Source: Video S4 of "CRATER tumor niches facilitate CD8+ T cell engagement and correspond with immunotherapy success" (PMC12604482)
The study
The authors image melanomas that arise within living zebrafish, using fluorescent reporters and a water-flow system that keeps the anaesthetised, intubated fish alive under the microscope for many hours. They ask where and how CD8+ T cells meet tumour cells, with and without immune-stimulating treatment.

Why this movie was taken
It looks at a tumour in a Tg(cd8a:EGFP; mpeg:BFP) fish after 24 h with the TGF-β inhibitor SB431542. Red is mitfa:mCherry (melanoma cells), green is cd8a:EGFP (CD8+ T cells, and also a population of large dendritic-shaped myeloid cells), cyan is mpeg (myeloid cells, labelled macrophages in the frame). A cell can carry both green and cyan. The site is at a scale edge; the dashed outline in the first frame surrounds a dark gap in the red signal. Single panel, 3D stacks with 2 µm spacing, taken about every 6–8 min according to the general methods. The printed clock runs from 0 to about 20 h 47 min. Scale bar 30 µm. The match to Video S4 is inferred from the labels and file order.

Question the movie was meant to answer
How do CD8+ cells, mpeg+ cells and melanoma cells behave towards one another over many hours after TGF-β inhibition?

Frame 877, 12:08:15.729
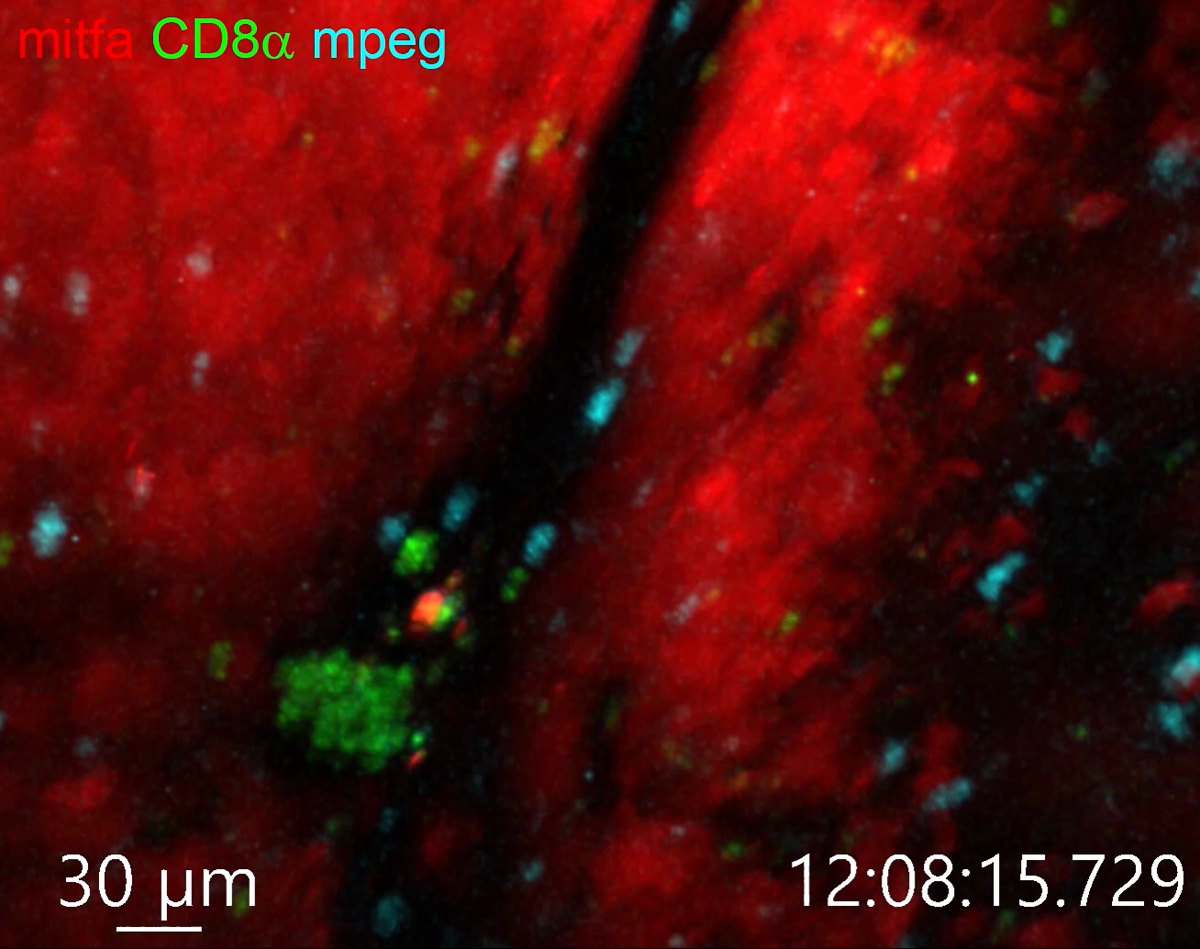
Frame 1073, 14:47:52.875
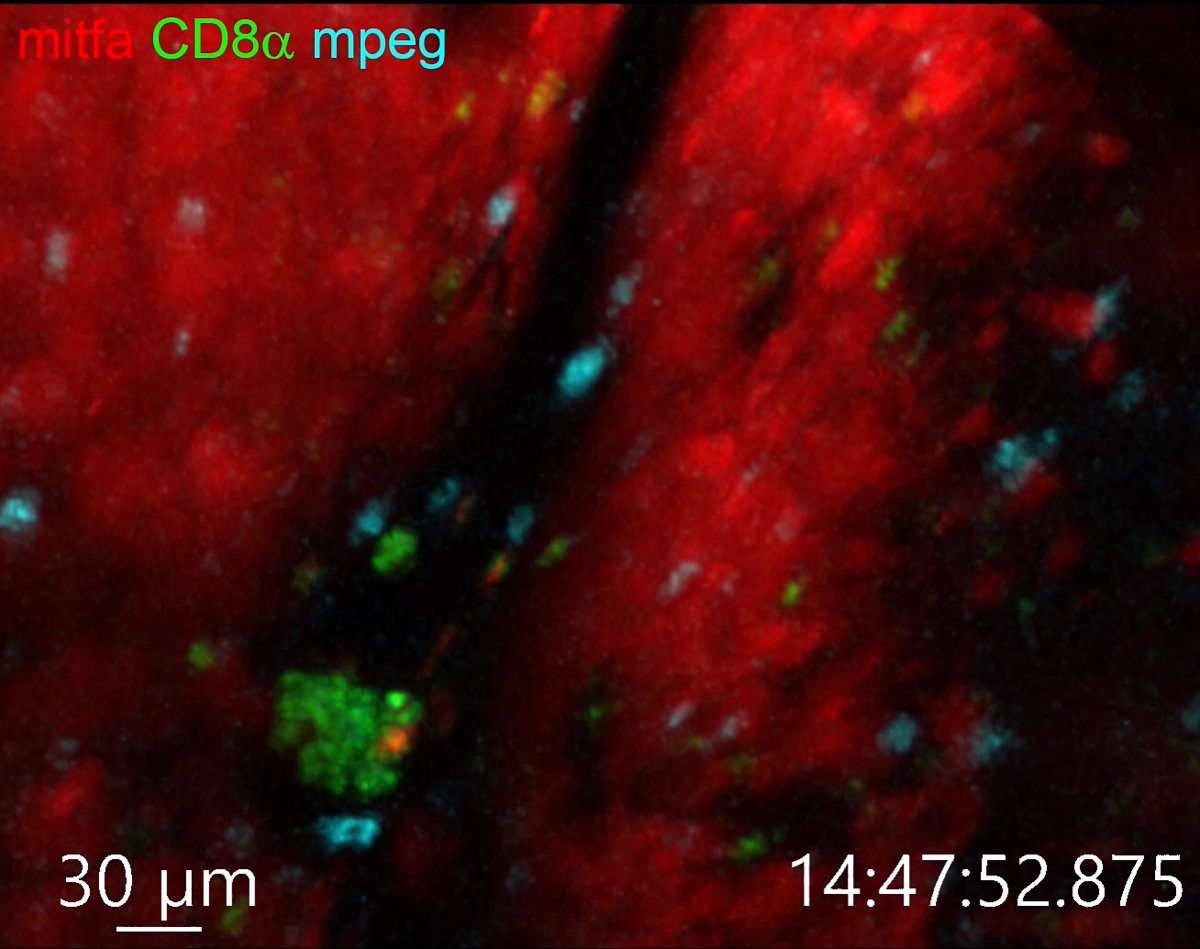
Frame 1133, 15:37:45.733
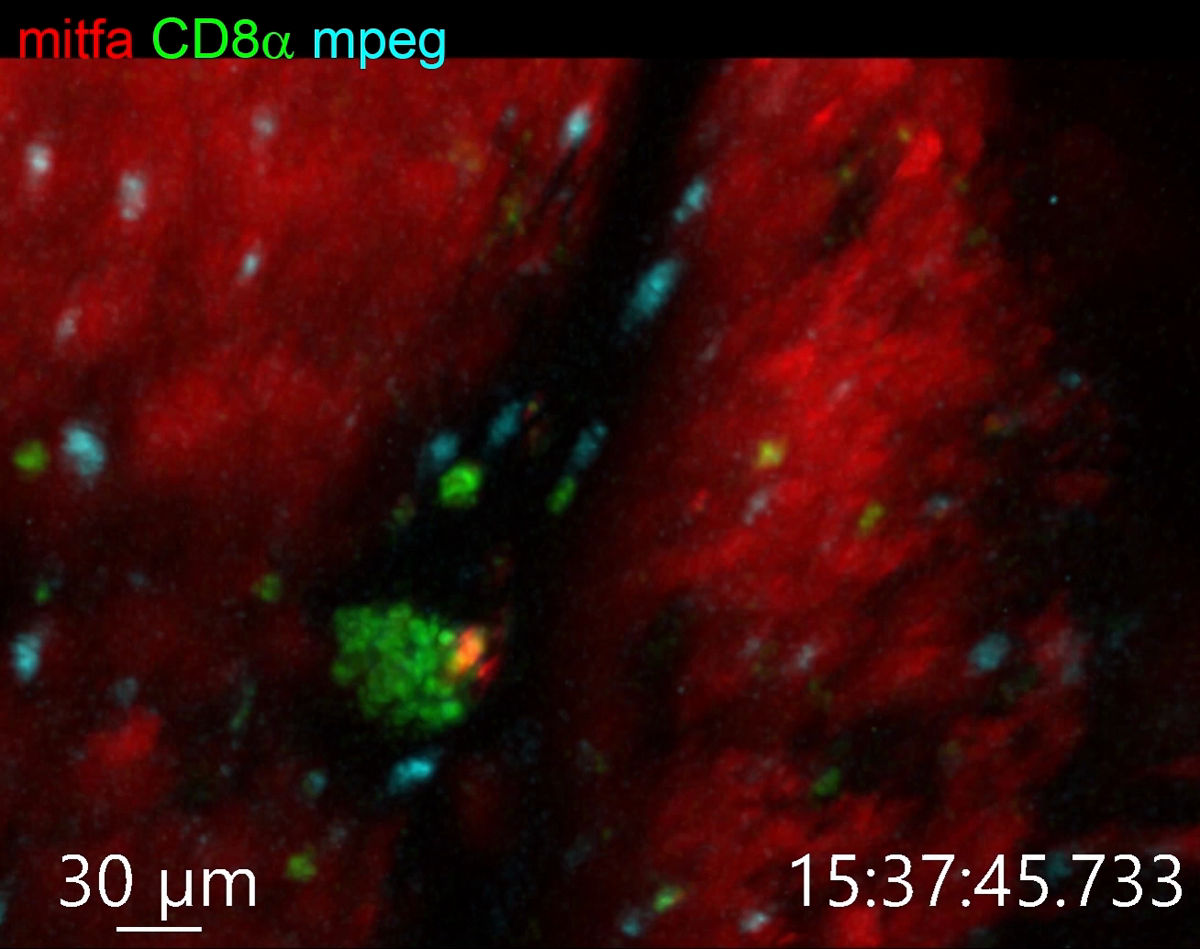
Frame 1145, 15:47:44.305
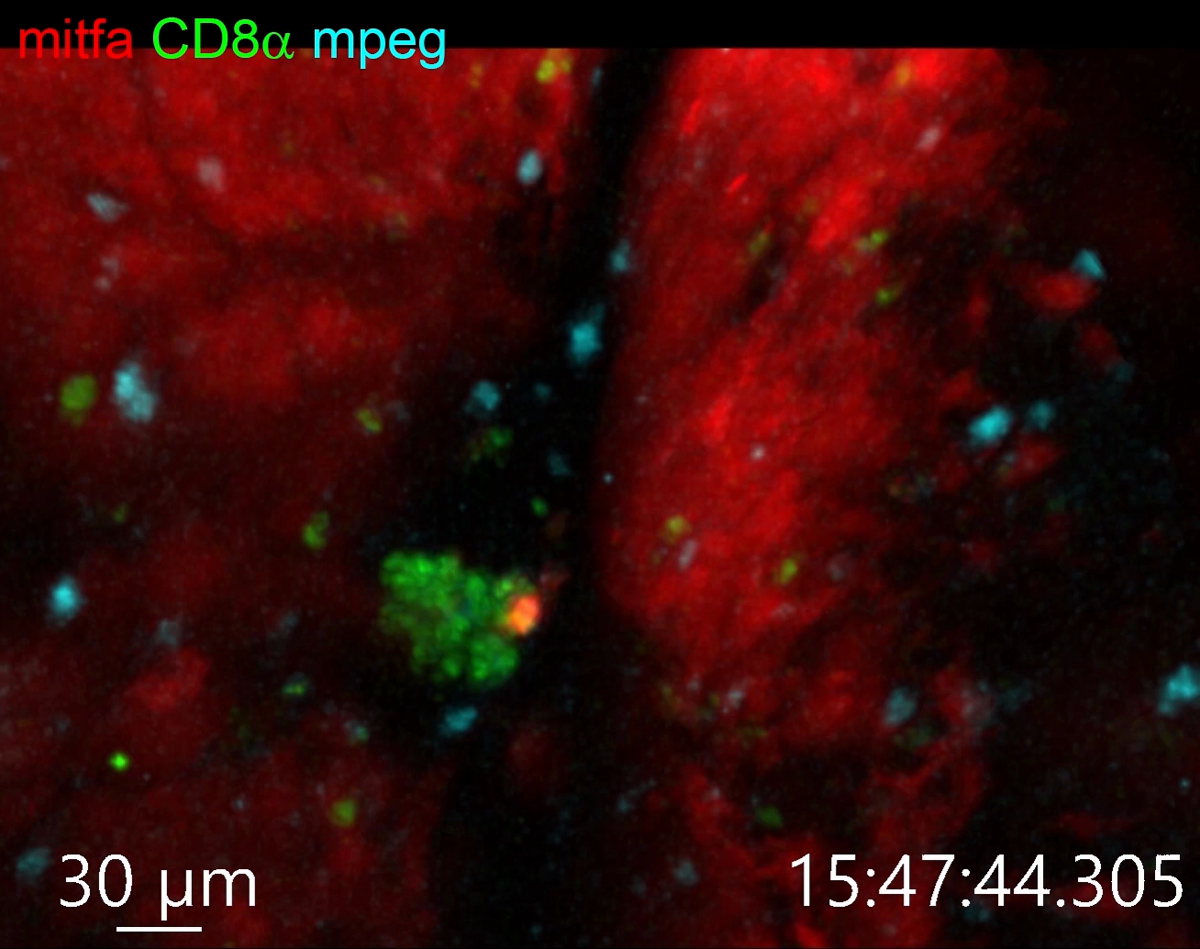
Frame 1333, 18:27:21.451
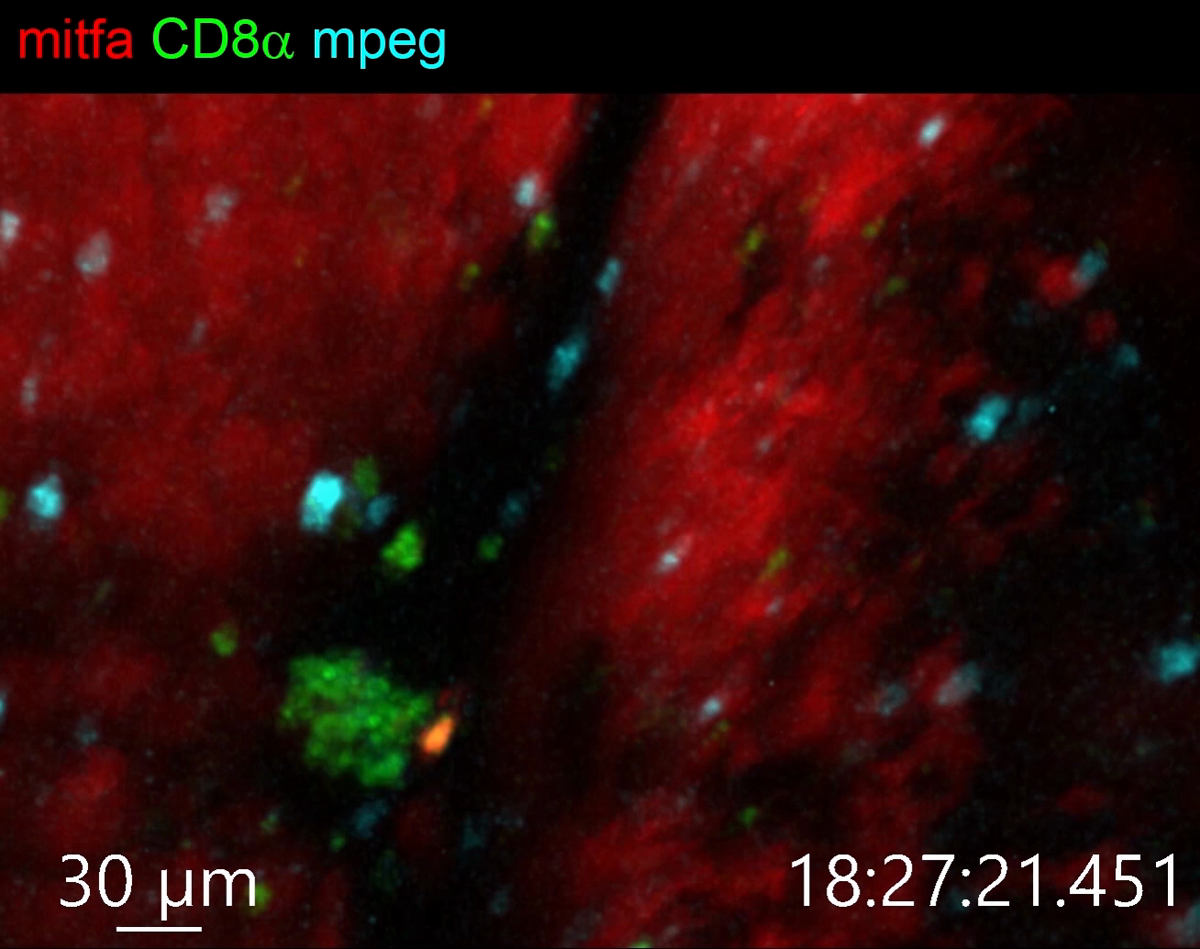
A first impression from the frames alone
The main melanoma body moves across the pocket onto the nearly stationary CD8+ DC, with a small CD8+ cell close behind. Seen: the mitfa+ body holds its place for about 13 h, closes slowly on the DC, covers about 20 µm between 13:38 and 13:48, and ends at the DC's rim. The DC barely moves and a small CD8+ cell follows. Established: DCs usually gain antigen by reaching or engulfing debris, and T cells are not usually described as bringing tumour cells to them. Inference: the body may crawl, be pushed or carried by the CD8+ cell, or be pulled by a dim DC process. This would be a tumour-to-DC transfer in which the target travels and the DC waits.

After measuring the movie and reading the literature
Tumour fragment moves onto a dendritic-like cell
In one living zebrafish melanoma, a bright tumour body among CD8+ cells shifted once by about 20 µm within ten minutes onto a large, nearly still dendritic-shaped immune cell, an event the authors already report as a hand-over from the T cells.

What the movie cannot tell comes first. There is no depth information and no way to test who moved the body, and this is one event in one fish.

At a scale edge, a bright red melanoma body sits among CD8+ cells near a large green dendritic-shaped cell (the 'DC'). The first reader saw the body cross to a stationary DC. A real step is there. Between clocks 13:38 and 13:48 the body moved 20.6 µm relative to nearby tissue; 20 of 21 other clean intervals gave 0.5-6.2 µm and one gave 10.1 µm. All five tissue tiles moved the other way. During later lurches of the field the correction left 1.8, 7.4 and 4.7 µm, so errors of several µm occur but do not explain 20 µm. The DC centroid moved only about 4 µm.

The body then stays with the DC. The edge gap was 11 µm or more at 45 of 49 time points before, and 3.8 µm or less at 41 of 41 afterwards, until about 20:27. A red fragment remains when the body leaves.

Several measurements go against the reader's account. The body did not hold its place for 13 h: it wandered, came within 6.9 µm at 12:28 and retreated, and was only 1.5 µm from the DC edge in 2D before the jump. The DC appears only at 5:39. The 'CD8+ cell close behind' may have followed by about 15 µm, or may be green signal that was on the body and was left in place; both matchings fit. The body also dims to a red peak of 162 at frame 1093, as if covered, so contact in depth is likely rather than shown. Movement with the CD8+ cluster is my leading guess at about 40%; capture by the DC, local pocket movement and crawling remain open.

The paper already reports the event. Its text says the CD8+ cluster transferred the mCherry+ fragment to a large mpeg+/CD8+ cell after about 14 h, and Figure S3O shows before and after, with a legend saying the T cells 'pass it' on. Figure S1 describes such cells and Figure 3 does not show this event. What I add is only the step's size and the fact that the movie does not resolve the T cells' role. None of the five other movies repeats it, though none is a matched test. Cultured DCs are known to take tumour membrane. I score it low.

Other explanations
1) Capture or pull by the DC (about 25%). For: the 2D edge gap was already 1.5 µm before the jump, and the body then slid along or into the DC flank. Against: no DC process is visible, and the mask growth includes the neighbouring green cell.
2) Local fluid or pocket movement carrying loose bodies (about 20%). For: possible collective shift of the string. Against: the DC and the cells above the pocket did not go with it.
3) Body crawls by itself (about 15%). For: elongated along its path, and it wandered earlier, including one 10.1 µm step. Against: 20.6 µm exceeds all 21 other clean steps.
4) Overlap in projection without contact (about 25%, independent caveat that can coexist with any of these). For: rendered view, no side view; red peak falls from 255 to 162 at frame 1093, as if covered. Against: the gap stays at 3.8 µm or less for 41 of 41 time points, including a field lurch, and a fragment is left.
5) Global drift or splice: rejected by landmarks and the continuous clock.

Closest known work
PMC12604482 (opened): the same movie and event, described as T cells passing the fragment to the DC. Left as new: only the size and abruptness of the step, the near-stillness of the DC, and the finding that the T-cell role is not resolved by the movie. PMC2518214 (opened in passages): cultured mouse DCs acquire membrane from irradiated tumour cells by a trogocytosis-like process; same end result, no T-cell role and no movement in vivo. Listings only, not opened: PMC4283639, PMC8151334 (reviews of MHC-dressed cells and trogocytosis), PMC8046802 (cDC1 uptake of tumour antigen). The preprint PMC11429731 was not available. Six searches listed no separate report of T cells carrying a tumour body to a waiting DC; this covers titles and abstracts only.

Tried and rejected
Whole-tumour phase correlation cannot exclude local sliding, so tile and near-pocket landmark matching was used. A first tile script failed. The apparent 12 µm extension of the DC's right edge (416 to 457 px) was rejected as a DC process because the mask includes the small CD8+ cell; a stronger opening did not remove it. The apparent duplicate at frames 997 and 1009 is uneven frame timing of one clock value. The a check tracker lost the body from frame 1162 (window limits); a check recovered it. The last two points of a check are the printed arrow and were dropped. Correction of my first draft: the clean comparison intervals number 21, not 14.

